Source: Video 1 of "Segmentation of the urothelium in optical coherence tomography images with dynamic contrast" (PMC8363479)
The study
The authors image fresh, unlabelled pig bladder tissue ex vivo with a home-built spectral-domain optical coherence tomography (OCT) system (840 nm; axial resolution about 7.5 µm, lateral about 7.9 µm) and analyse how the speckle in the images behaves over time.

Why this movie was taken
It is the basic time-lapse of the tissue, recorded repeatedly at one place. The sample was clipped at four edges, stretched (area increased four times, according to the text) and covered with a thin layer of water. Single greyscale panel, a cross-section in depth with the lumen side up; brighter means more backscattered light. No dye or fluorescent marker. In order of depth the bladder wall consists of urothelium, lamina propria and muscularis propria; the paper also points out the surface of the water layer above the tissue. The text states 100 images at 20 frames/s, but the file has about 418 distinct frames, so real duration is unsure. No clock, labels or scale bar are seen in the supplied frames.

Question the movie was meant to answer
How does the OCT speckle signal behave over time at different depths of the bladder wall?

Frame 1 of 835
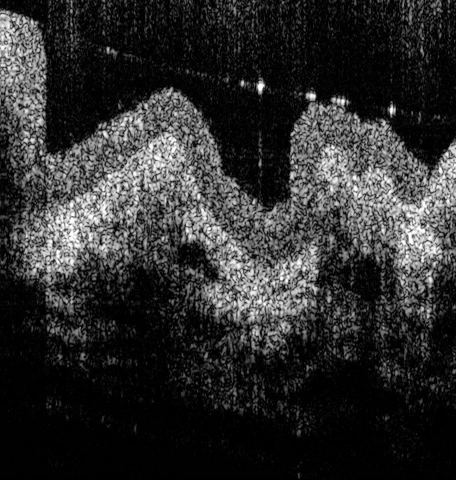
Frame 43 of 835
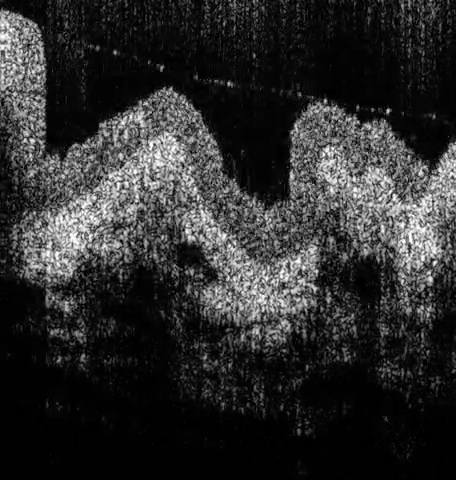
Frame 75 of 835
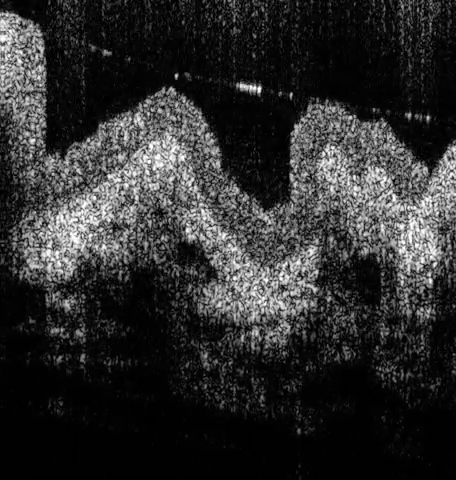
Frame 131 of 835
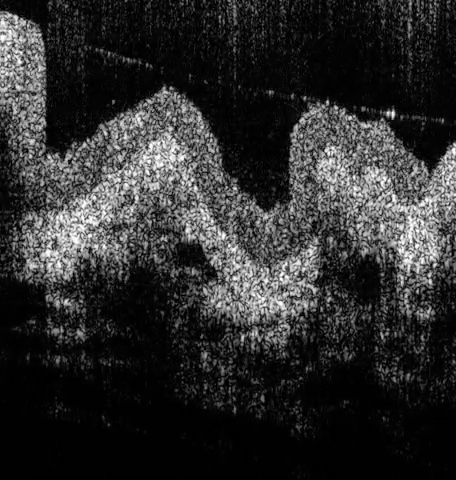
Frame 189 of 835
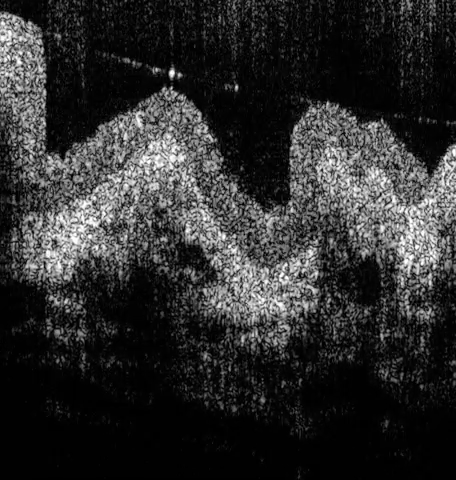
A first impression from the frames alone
Mobility may peak in the middle of the urothelium. My earlier measurements found the luminal edge and base of the urothelium changing less than its middle. Known: umbrella cells carry rigid uroplakin plaques and a dense cytoskeleton, and basal cells attach to the basement membrane. Inference: these restraints could slow their contents, with intermediate cells the most mobile. The main alternative is that edge pixels mix in stable lamina propria, or carry a fixed brightness step at the lumen that raises correlation.

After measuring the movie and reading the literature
Bladder lining flickers most in its middle
In one piece of stretched pig bladder, the speckle signal from the lining flickers most in the middle of its thickness, less near the water-facing surface (6 of 6 regions) and less near the base (5 of 6 regions), but the movie cannot tell why.

What counts against the idea comes first. One of six regions, the flank, has no quieter base; at 7-11 pixels from the base its difference from the middle is -0.007 [-0.075, 0.035]. The authors' variance map of another image looks active nearly down to the boundary, and their text places intense motion in the 'middle and the lower part'. There is one movie and one specimen, so nothing can be said about bladders in general.

The bladder lining flickers in OCT because small structures inside its cells shift between images. I measured how alike successive frames are at each depth. The outer zone is steadier than the middle in 6 of 6 regions (by 0.10-0.23 in correlation). The base at 5-9 pixels is steadier in 5 of 6 (by 0.09-0.16), including the named left-hand crest and the furrow; further in, at 7-11 pixels, it is weaker but still clear in the same five. Static lamina propria gives .93 against .44 in mid-lining. The pattern survives removing each pixel's own mean and matching brightness.

Blurred edges explain only part. Speckles are about 2 pixels in size and simulated blur reaches about 4 pixels, whereas the quiet zones reach about 10 pixels from the base and 16-20 from the lumen, roughly 25-33 and 40-60 micrometres by scale bars I read. To produce the basal effect, static stray light would have to add some 20-50% of the local power, depending on display scaling, while brightness there is flat or changes little; attenuation could mask some of it. A ragged base therefore remains possible. Motion accumulated overhead cannot explain a base steadier than the middle.

The cause is untested. Decorrelation times of 1-30 ms are shorter than the frame interval of about 50 ms, so the movie shows how much signal moves, not how fast. Restraint by plaques or basement membrane is possible. So are differences in content: the sample's histology shows pale vacuolated middle cells over a dense basal band of nuclei, and the bladder had been flushed with DI water. Staining, osmotic change, metabolic arrest and faster imaging would be needed.

The surface half is already in the source paper, which blames sparse organelles. The basal half is not in it. Corneal dynamic OCT shows layered epithelial motility, with basal cells above average, the opposite sense. What is left as new is a depth profile and a quieter base in five regions of one sample: modest, with cause unknown.

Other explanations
1. First reader's mechanical restraint (uroplakin plaques, cytoskeleton, basement-membrane anchoring), about 20%. For: direction fits at both edges. Against: outer zone of 40-60 um seems thicker than one stretched umbrella layer (inference); the paper's decorrelation times are 1-30 ms against a frame interval of about 50 ms, so the movie gives the amount of fast fluctuation, not its speed. Untested.
2. Few dense organelles below the apical surface (authors), about 20%, surface half only. Against: the outer layer is brighter than the middle, though attenuation also lowers deeper signal.
3. Border mixing, ragged base or axial side lobes, about 15% as the whole basal effect, and a likely contributor within 4-5 px. For: one flank shows no basal effect; the effect weakens at 7-11 px; weak tails exist above the surface, mean falling from 27 to 12 grey levels over 6-8 px. Against: simulations and widths, but attenuation could hide added static light.
4. Fixed brightness step at the lumen: real in the outermost pixels, removed by trimming and own-mean subtraction; under 5%.
5. Depth build-up of decorrelation or falling signal-to-noise: under 5%. It cannot make correlation rise again at the base, nor give .93 in lamina propria.
6. Bulk drift: slow, lamina propria r1 .93-.97; under 3%.

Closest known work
Nearest: PMC8363479 (source, opened): same movie; reports motion mostly in middle and lower urothelium, less sub-apically, attributed to organelle density. Left as new: a depth profile and a basal decrease in 5 of 6 regions of one specimen.
PMC9145126 (opened, passages): dynamic microscopic OCT of mouse cornea separates superficial from basal epithelium by fluctuation spectrum; basal motility coefficient 0.431 against 0.361 for the whole epithelium. Same: layered dynamic contrast. Differs: basal cells above the average, opposite to our base; other tissue, 1 um resolution.
PMC12041670 (opened, passages): OCT of pig bladder under osmotic change; the passages returned measure thickness and histological layers, not speckle dynamics by layer.
PMC12580178 (opened, passages): dynamic OCT of human airway epithelium and subepithelial tissue; no depth profile of motility in the passages returned.
PMC11223688 (separating fluctuating from stationary parts): abstract only.
Searches for layered urothelial dynamics found no other bladder paper.

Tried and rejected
Edge mixing as the whole cause (gradient-defined base). Brightness confound. Static background (own-mean removal). Drift. One-off episode (thirds). The first simulation was not tuned (mid r1 about 0.2), so only its reach is used; the second is tuned to .44 but has no spatial model. My hand-drawn base at the furrow tip dips into lamina propria (columns 272-288, last tenth); a check used columns 235-265 instead. The first profile's furrow entry (235-288) includes that tip. Bright columns x=110-145 and the shadowed base near x=315 were left out of regional profiles. Fig. 4b was only viewed, not measured.

